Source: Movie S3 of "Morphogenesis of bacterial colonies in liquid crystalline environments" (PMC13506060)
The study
The authors grow non-motile bacteria in nutrient medium containing disodium chromoglycate (DSCG), a non-toxic substance that forms a nematic liquid crystal (elongated molecular stacks that align along a common direction). They compare this with growth in liquid-crystal-free medium and ask whether the surroundings affect how colonies are arranged.

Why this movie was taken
It is a test in which the surrounding fluid is exchanged during imaging. E. coli W3110 lacking flhDC (non-motile) constitutively express GFP in the cytoplasm, so cells appear green. They first grow without flow in LB with 15 w/w% DSCG, in a sealed glass-bottom dish at about 30 °C (label PUMP OFF, negative times). From t = 0, DSCG-free LB is pumped in at 2.5 µL/min (label PUMP ON), so the DSCG concentration falls with time. Single-panel fluorescence confocal view from below. The printed clock runs from -68 to 399 min; scale bar 30 µm. A companion movie (S4) flushes with 15 w/w% DSCG instead.

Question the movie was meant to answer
How are the cells arranged relative to one another before and during replacement of the liquid crystal by ordinary medium, and does the arrangement depend on the liquid crystal being present?

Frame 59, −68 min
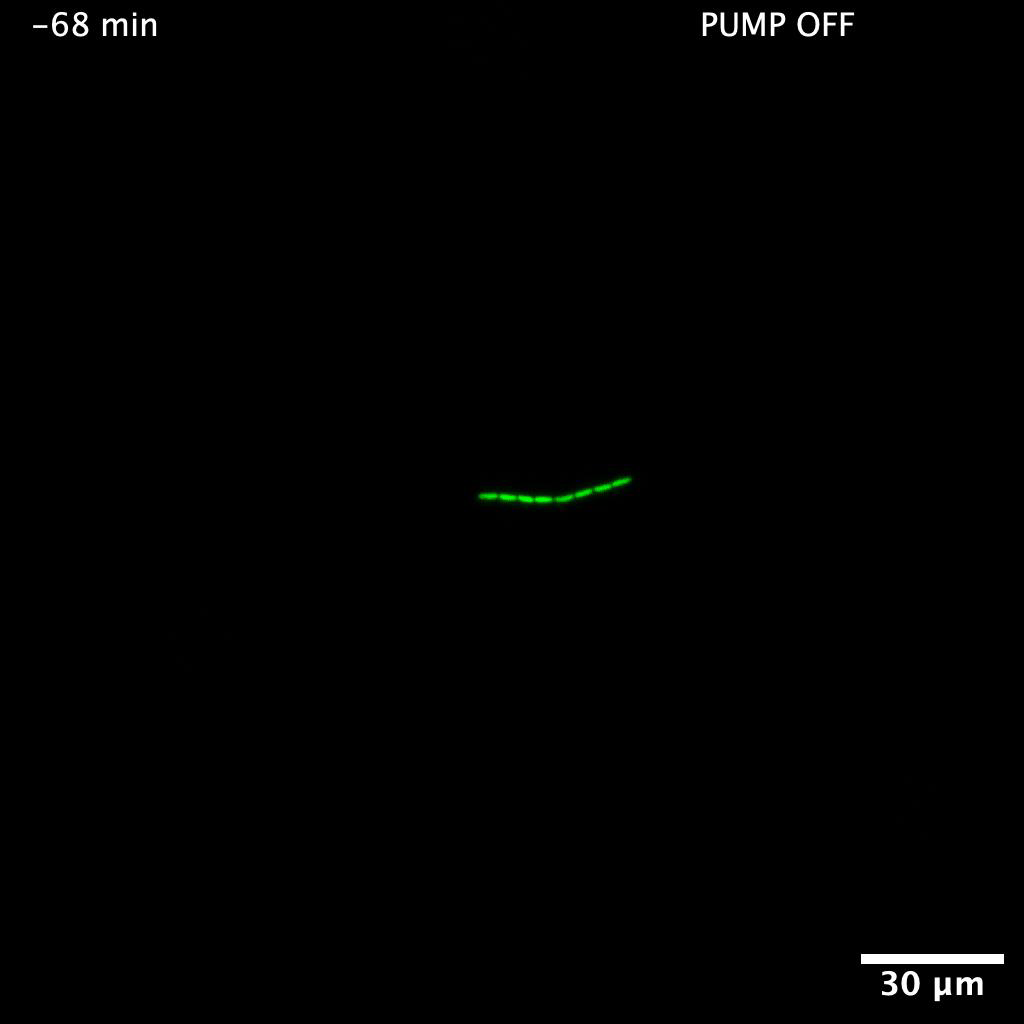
Each E. coli rod grows by lengthening its side wall and divides by building a septum at mid-cell, so two sisters are born end to end. In ordinary liquid, non-motile sisters usually separate and drift apart by Brownian motion, or buckle and slide alongside each other when crowded. Here the rods grow in nematic DSCG, whose stacked molecules resist being bent. A rod lying along the director disturbs that order least, so the elastic medium should penalise sisters that rotate or slip out of line. The experiment tests whether this external force holds the cells together by later washing the DSCG away. Lacking flhDC, the cells make no flagella and cannot swim, so growth, division and outside forces must set their arrangement.

The movie opens at −126 min with four rods in one file about 15 to 17 µm long. All four divide between about −107 and −97 min, nearly in step, and the file doubles to about 33 µm by −68 min, when eight rods of about 4 µm lie pole to pole. None has left the line. Such synchrony fits descent from one recent founder. Cytoplasmic GFP dips at each junction, consistent with septa or abutting poles; it cannot show whether sisters are still joined by cell wall. The file bends gently near its middle, already so at the start, so it is not rigidly straight, perhaps following a locally curved director, which is not imaged here.

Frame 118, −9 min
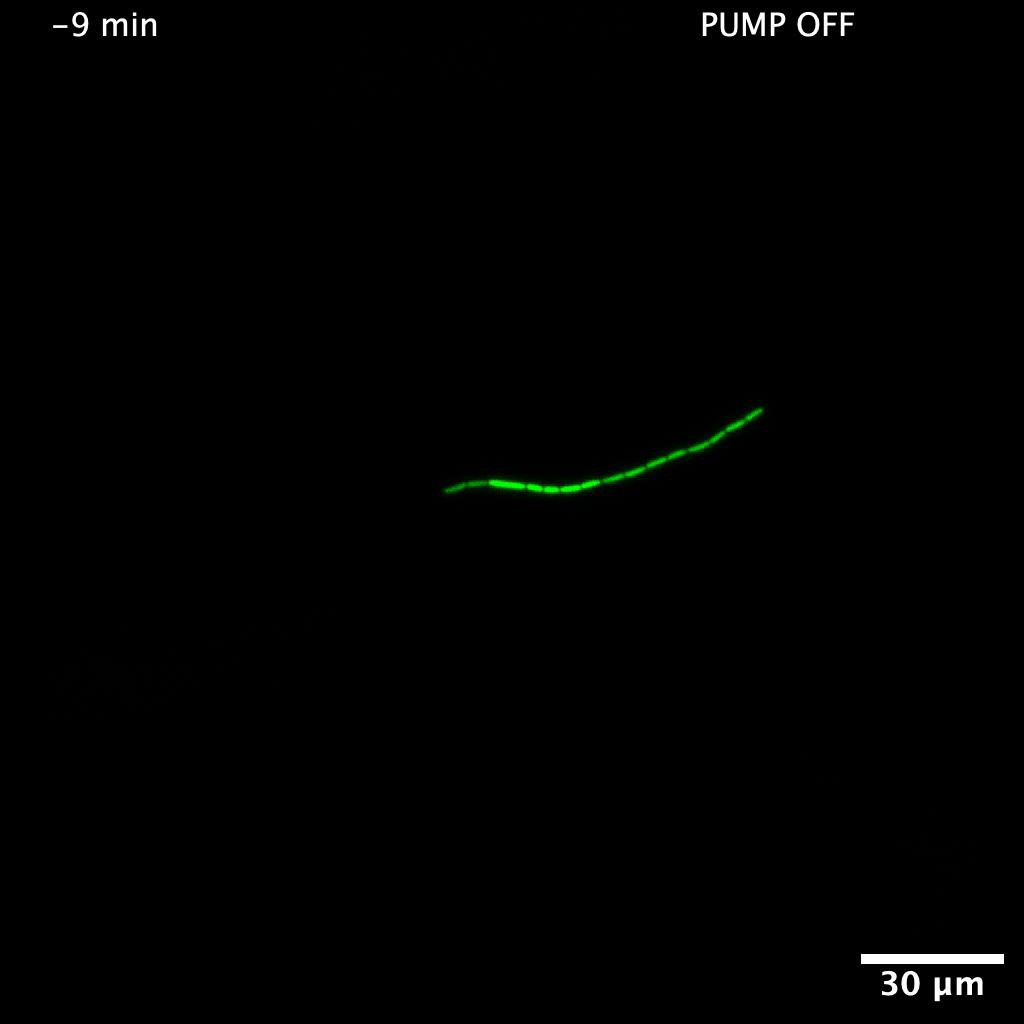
Every part of the file keeps growing and dividing along one axis, and the new sisters stay in line. Over 59 min the chain lengthens from about 32 to 70 µm, roughly one doubling every 50 to 55 min, and about 15 rods are now resolvable. One near the dimmer end is about 7 µm long with no clear septum, so it is probably late to divide; the others have completed about one cycle. DSCG therefore permits steady growth, and no rod has slipped beside another.

The two ends do not advance equally: one moves about 30 µm, the other only about 7 µm. The main bend stays nearly in place while most of the added length appears beyond it. If growth is even, cells are being pushed through the bend, as expected if the nematic or the glass guides their path. Unequal drag is possible too. The weaker GFP at the slow end may only mean it tilts out of focus. The slight new undulations could be early buckling or local director curvature.

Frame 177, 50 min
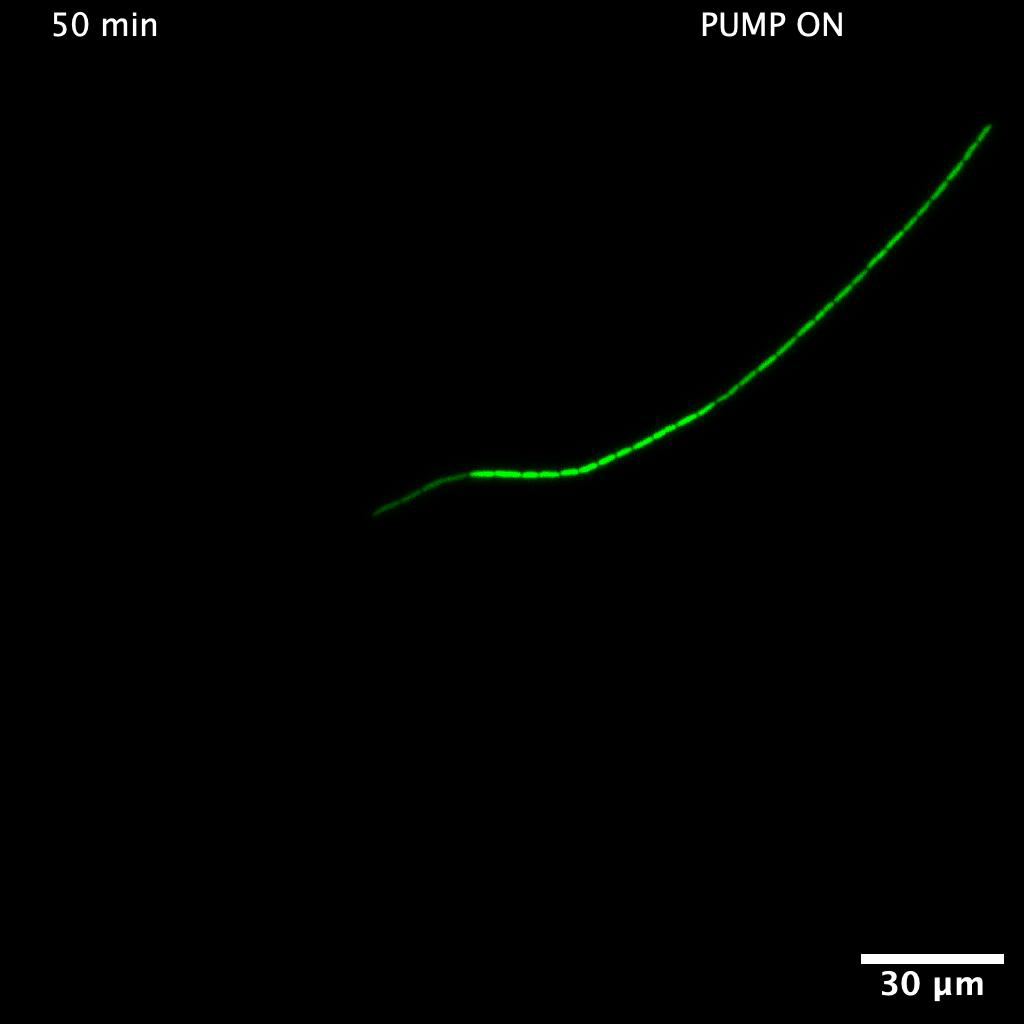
The chain keeps growing as one file through the first 50 min of washing: it goes from about 70 to 160 µm, doubling in roughly 50 min with no lag at pump start. The 7 µm rod has been replaced by shorter rods, so it probably divided late. No rod has slipped alongside another or broken away. At this slow flow, local DSCG may still be nematic, so persistent order does not yet show that sisters hold together without it.

Growth is even along the file. The brighter stretch and dim short arm each slightly more than double, and the brighter stretch's outer edge moves well beyond the bend, so cells are indeed pushed through it. The sharp, growing GFP steps suggest inherited expression differences, so my focus explanation was probably incomplete.

The long arm advances about 77 µm, against 16 µm for the short arm, loses its small undulations and turns some 20° further. Flow drag or a reorienting director could do this. In the DSCG-flush companion a chain's long arm also curves away soon after pumping starts, so loss of DSCG is not needed for the turn.

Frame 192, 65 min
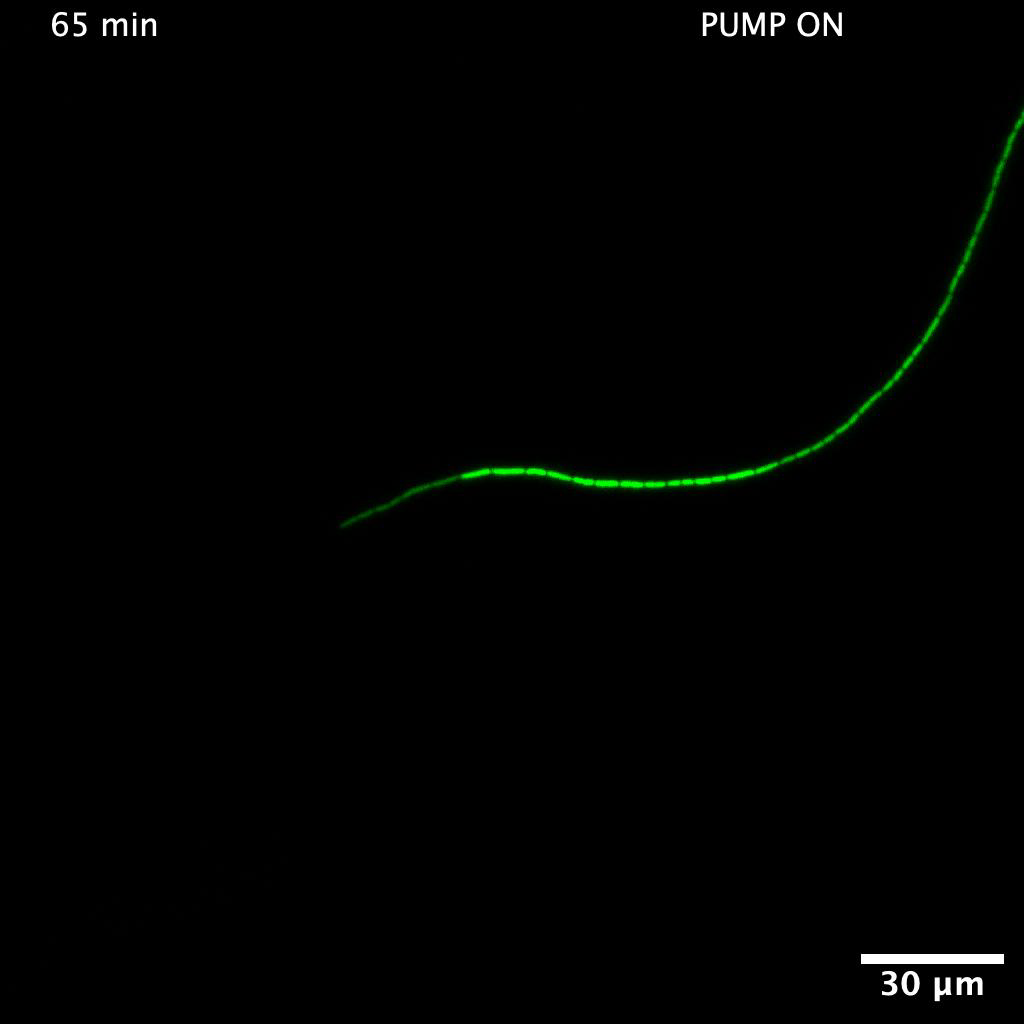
The chain keeps growing as one unbroken file, but it no longer slides along its own track: it now bows sideways. The brighter stretch lengthens from about 53 to 66 µm and the dim short arm by a similar fraction, so doubling still takes about 45 to 50 min as DSCG is diluted. The long arm's tip has left the view, so total length and that end's fate can no longer be followed.

The old bend flattens while a broader curve develops farther along the long arm. Mid-chain cells shift laterally by up to tens of µm and the outer arm steepens, yet the short arm mostly extends along its own line. This weakens my idea that a fixed director or the glass guides cells through a stationary bend. Growth against drag could be buckling the chain; flow or director reorientation could also do this. Dilution need not be involved, because chains in the companion movies also bend sideways in 15% DSCG, with or without flow. Small kinks at some junctions are still accommodated without sisters separating, and local DSCG remains unmeasured.

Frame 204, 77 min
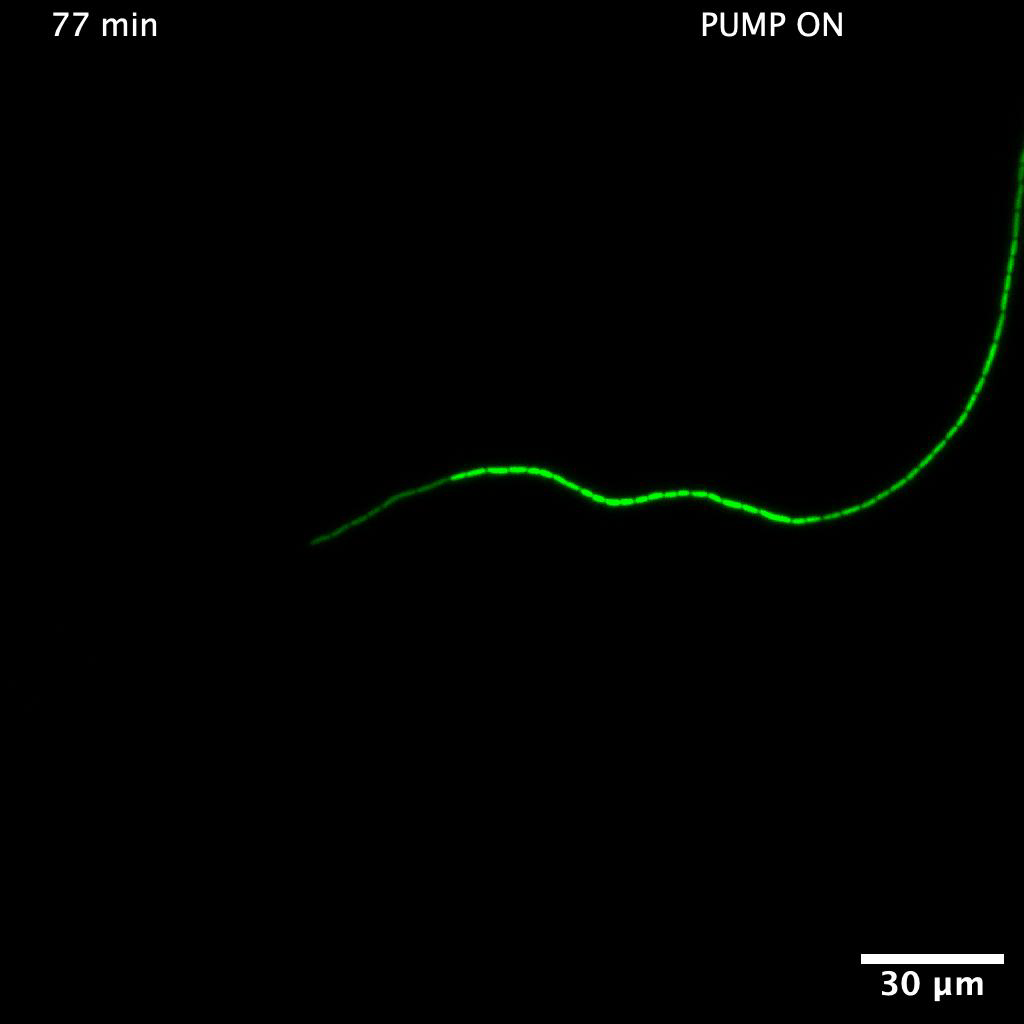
The growing chain is probably under compression and buckling: the brighter mid-chain, nearly smooth at 65 min, has folded into alternating bends about 35 to 40 µm apart. The bends are already shallow by 69 min, then deepen steadily. Growth continues meanwhile, with the brighter stretch going from about 66 to 76 µm and the dim short arm from about 28 to 32 µm, so doubling takes roughly 55 min. Cells in the middle must push long arms through the medium, so load should be highest there. Resistance from the surroundings could favour several short bends over one broad bow.

The deepest bend moves along with the cells at the edge of the brighter stretch, which further weakens the fixed-track idea. The long arm swings sideways about 13 µm and steepens, so flow or a reorienting director may also contribute. Sisters tilt at their junctions yet stay end to end, with no break or side-by-side packing. Whether the nematic or residual wall links hold them remains open.

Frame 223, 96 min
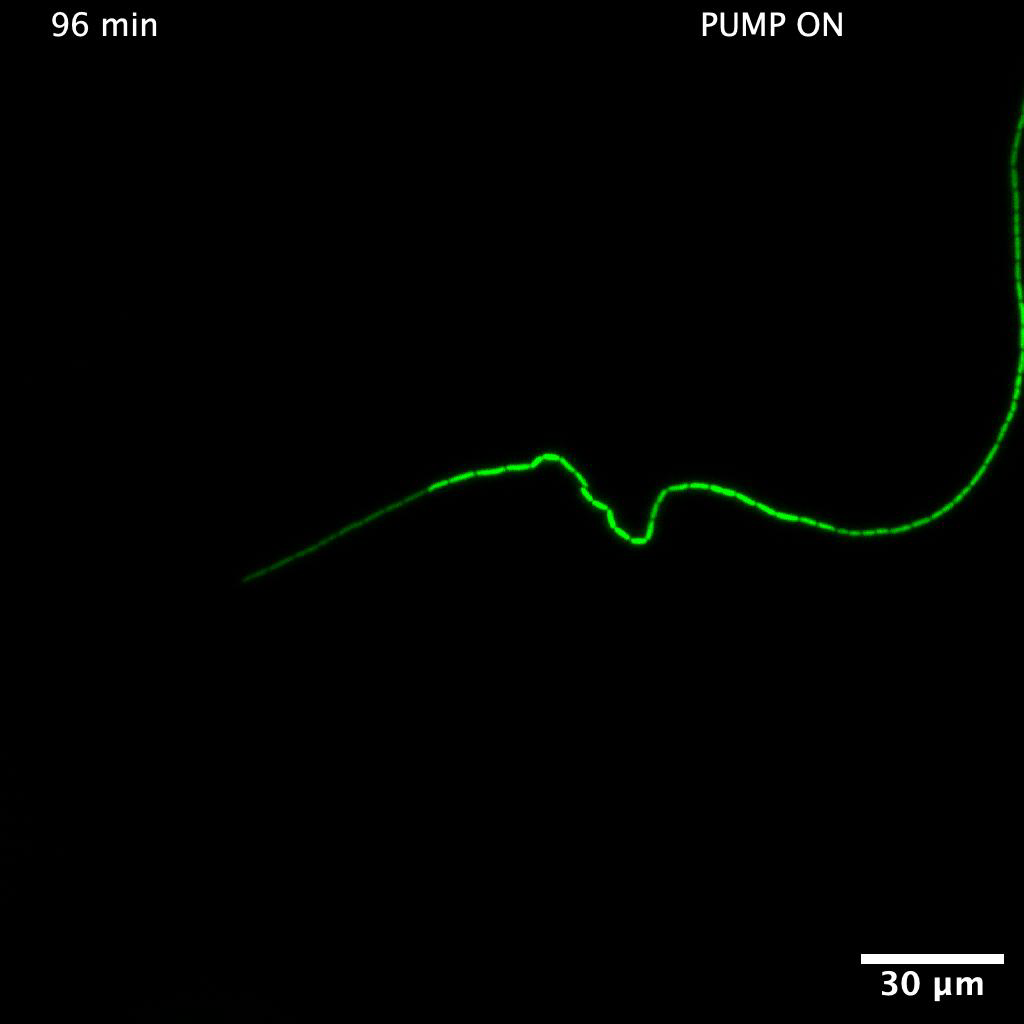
The chain's buckling is now concentrating into one deep fold instead of growing evenly. The mid-chain fold deepens from about 7 to 17 µm, while the shallower bend near the edge of the brighter stretch broadens and the dim short arm straightens. The brighter stretch gains about 27 µm of contour (76 to 103 µm), but its ends move only about 11 µm farther apart, so much of the new length is being folded up rather than pushing the arms outward. Once a fold starts, feeding it is probably easier than driving the arms against drag. Doubling takes about 45 min, so compression is not visibly slowing growth.

From about 90 min, the fold's longer limb breaks into cell-sized zigzags. Individual rods stay nearly straight and tilt at their junctions, which act as hinges. At one kink, neighbouring poles look slightly offset, perhaps the first slip out of line, although the file remains continuous. Growth load may be enough to cause this: in the companion flushed with constant DSCG, junctions also kink, slip and part, one of them within 30 min of pump start. Weaker alignment as DSCG dilutes could still add to it.

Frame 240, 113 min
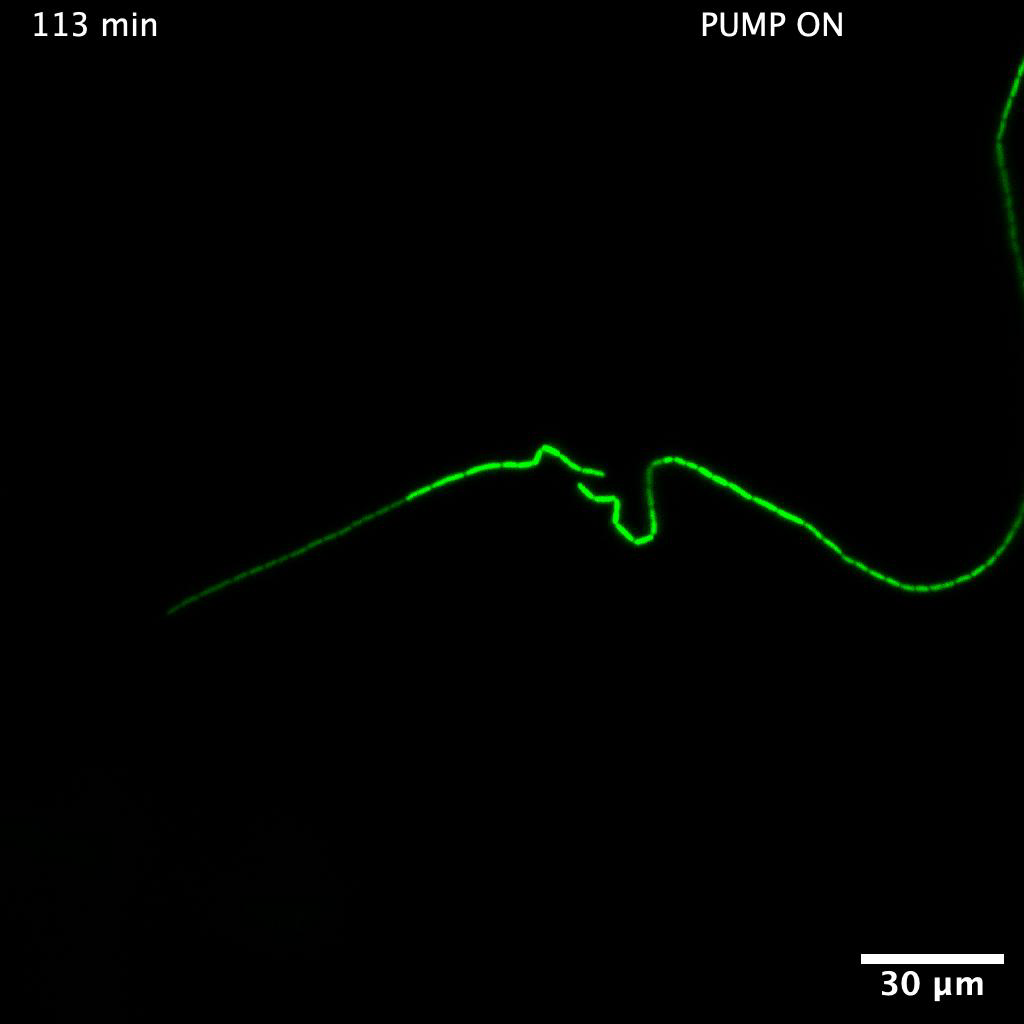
The buckled file has now snapped at one junction, so a single colony chain has become two. The break comes at the offset kink seen at 96 min, where the poles have clearly parted by 102 min. The two free ends then slide past each other, overlapping by about 5 µm at 113 min but lying some 4 µm apart rather than packing side by side. Compression and hinge-like bending probably turned this junction until growth pushed its cells past one another. At this site, neither a wall link nor the diluting DSCG held the sisters together; all other visible junctions hold.

The break does not straighten the folds. Steps beside it sharpen, and the limb toward the long arm steepens from about 12 to 17 µm, so drag along the arms probably still opposes expansion. Growth is unaffected: the brighter stretch goes from about 103 to 129 µm and the dim arm from 44 to 56 µm, doubling in about 50 min. The long arm's broad bow deepens, and a sharp new kink forms farther out, so hinging is no longer confined to mid-chain.

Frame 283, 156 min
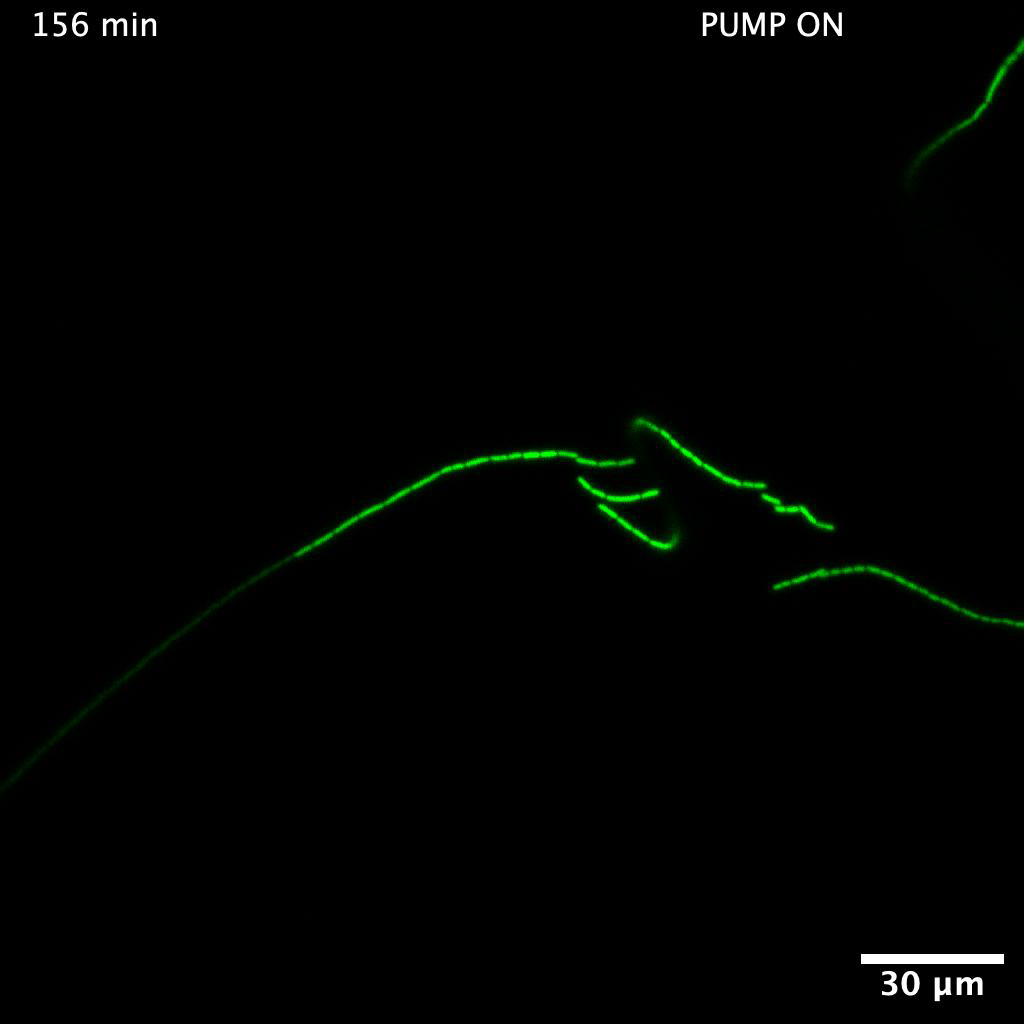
The colony is now fragmenting as its hinges fail one after another, leaving at least four pieces. A junction at the edge of the brighter stretch kinks sharply by 127 min and has parted by 132, with the free ends quickly thrown about 10 µm apart. By 130 min the zigzag limb also breaks, freeing a short U-shaped run of cells. After 142 min smaller offsets open between neighbouring poles, so sisters are slipping past one another. Beside the first break the dim arm's side straightens and slides outward, so breakage does relieve load, but late.

Growth is also beginning to slow. The dim arm grew from about 56 to 75 µm by 134 min before leaving view, a doubling time near 50 min, and the freed run lengthens at a similar rate until about 143 min. It then gains only about 4% to 156 min, while the brighter part of the dim arm's side now needs about 90 min to double. Altered nutrients, temperature or osmotic conditions could be responsible.

The fold's connecting limb and the long arm fade, probably because buckling lifts them out of the focal plane, so some links cannot be checked. Most sisters still lie end to end and fragments do not scatter; residual nematic order, wall links or slow diffusion of long chains could explain this.

